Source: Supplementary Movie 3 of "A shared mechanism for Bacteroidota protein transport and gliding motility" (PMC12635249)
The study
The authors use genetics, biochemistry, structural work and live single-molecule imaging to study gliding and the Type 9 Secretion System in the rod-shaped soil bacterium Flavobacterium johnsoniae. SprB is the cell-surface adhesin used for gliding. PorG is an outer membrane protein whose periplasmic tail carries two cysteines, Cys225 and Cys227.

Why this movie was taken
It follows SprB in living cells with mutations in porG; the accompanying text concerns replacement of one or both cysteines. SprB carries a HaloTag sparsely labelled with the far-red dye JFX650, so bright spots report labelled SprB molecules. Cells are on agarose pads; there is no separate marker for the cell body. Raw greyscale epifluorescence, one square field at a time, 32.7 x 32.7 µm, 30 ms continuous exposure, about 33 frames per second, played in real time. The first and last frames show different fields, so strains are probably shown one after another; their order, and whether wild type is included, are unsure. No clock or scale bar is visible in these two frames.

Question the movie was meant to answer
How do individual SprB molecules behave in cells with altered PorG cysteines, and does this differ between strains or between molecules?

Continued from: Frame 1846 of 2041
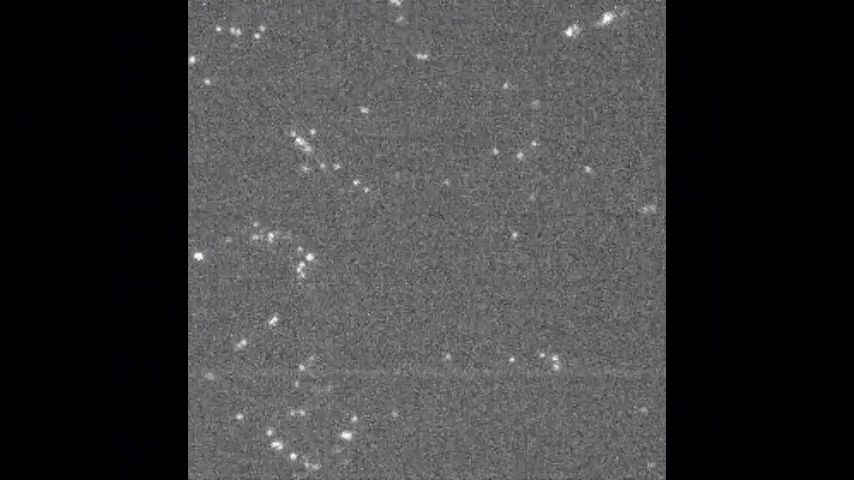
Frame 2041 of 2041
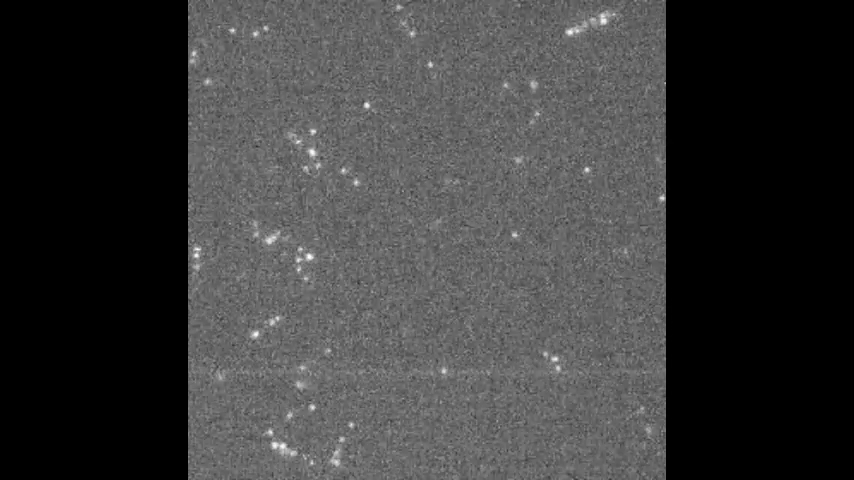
The ΔporG cells leave SprB undriven to the end of the movie. In the lower-left cell the adhesins still spread, bunch and spread again, but by irregular jumps that keep reversing, and from about the start of this interval one SprB sits fixed in mid-cell. The top-right row changes its outline through small local shifts. Many other SprB stay fixed for all 5.9 s, including a lone one right of centre, and those near the lower-right trio move by only a few tenths of a micrometre. Steady travel along a whole cell, with a turn at the pole, is never seen.

Taken over this segment, SprB on ΔporG cells moves faster than 1 µm/s for only about 3% of the time it can be followed, against 39% in C225S, 49% in C227S and 26% in the double mutant, and its successive steps do not keep a direction. PorG is therefore probably essential for sustained propulsion of SprB, by keeping the motors coupled to it, by getting it to the surface, or both; the label cannot tell exported from trapped SprB.

Either cysteine alone seems enough for normal driving, and losing both makes it patchy. A bond from PorG to the GldK-GldN ring that either cysteine can make would explain this, but nothing here shows that bond.

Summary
*Flavobacterium johnsoniae* exports the adhesin SprB through its Type 9 Secretion System. From other work, proton-driven GldL/GldM motors then move it along the cell surface. The movie shows four strains in turn, each named on a card: porG C225S (seen from about 2 s to 15 s), porG C227S (about 17–31 s), porG C225S,C227S (about 33–46 s) and ΔporG (about 48–61 s).

In both single mutants, nearly every cell carries SprB that sweeps 4–6 µm from end to end at about 1.6–2.6 µm/s and reverses at probable poles, while the cells stay in place. In the double mutant some cells do the same, but in others SprB jumps to and fro at random, as if diffusing. In ΔporG cells SprB is abundant but mostly fixed or wandering, and no molecule shuttles along a whole cell.

Every strain also holds stationary SprB. In the first three, moving SprB passes stationary SprB on the same cell, so there immobility belongs to individual molecules.

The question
The movie answers this well for movement. Strains differ: on cells, followed SprB exceeds 1 µm/s for 39% of the time in C225S, 49% in C227S, 26% in the double mutant and about 3% in ΔporG. A wild-type field in a companion movie gives 76%; this movie contains no wild type. Either cysteine alone supports normal driving, loss of both leaves it patchy from cell to cell (frames 1086–1531), and loss of PorG nearly abolishes it (frames 1596–2041). Molecules also differ within a strain: some are driven fast, a few slowly, others diffuse or stay fixed. Each strain has one field, so the percentages are rough, and the label does not distinguish exported from trapped SprB.

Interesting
First, either cysteine suffices but losing both weakens transport. Either one may bond PorG to a partner, perhaps GldK, and stabilise the link from motor to track; alternatively the double change may lower PorG levels. The movement difference is fairly secure, the bond a guess. Non-reducing blots for a PorG–GldK adduct and PorG levels in each strain would test it.

Second, SprB in ΔporG cells is plentiful but undriven, as in the ΔgldK cells of a companion movie. Export may have failed, leaving SprB in the periplasm, or surface SprB may be uncoupled from its motors. Loss of driving is well supported, the reason open. Surface labelling with an impermeant Halo ligand and secretion assays would separate the two.

Third, moving SprB passes stationary SprB, and one upper C225S cell carries fast and slow SprB together. Parallel lanes, proposed for wild-type cells (PMC9870892), or stalled molecules stuck to the substrate or off the track, could explain this. Coexistence is nearly certain, its cause unknown. Tracking in three dimensions on non-adhesive surfaces would help.

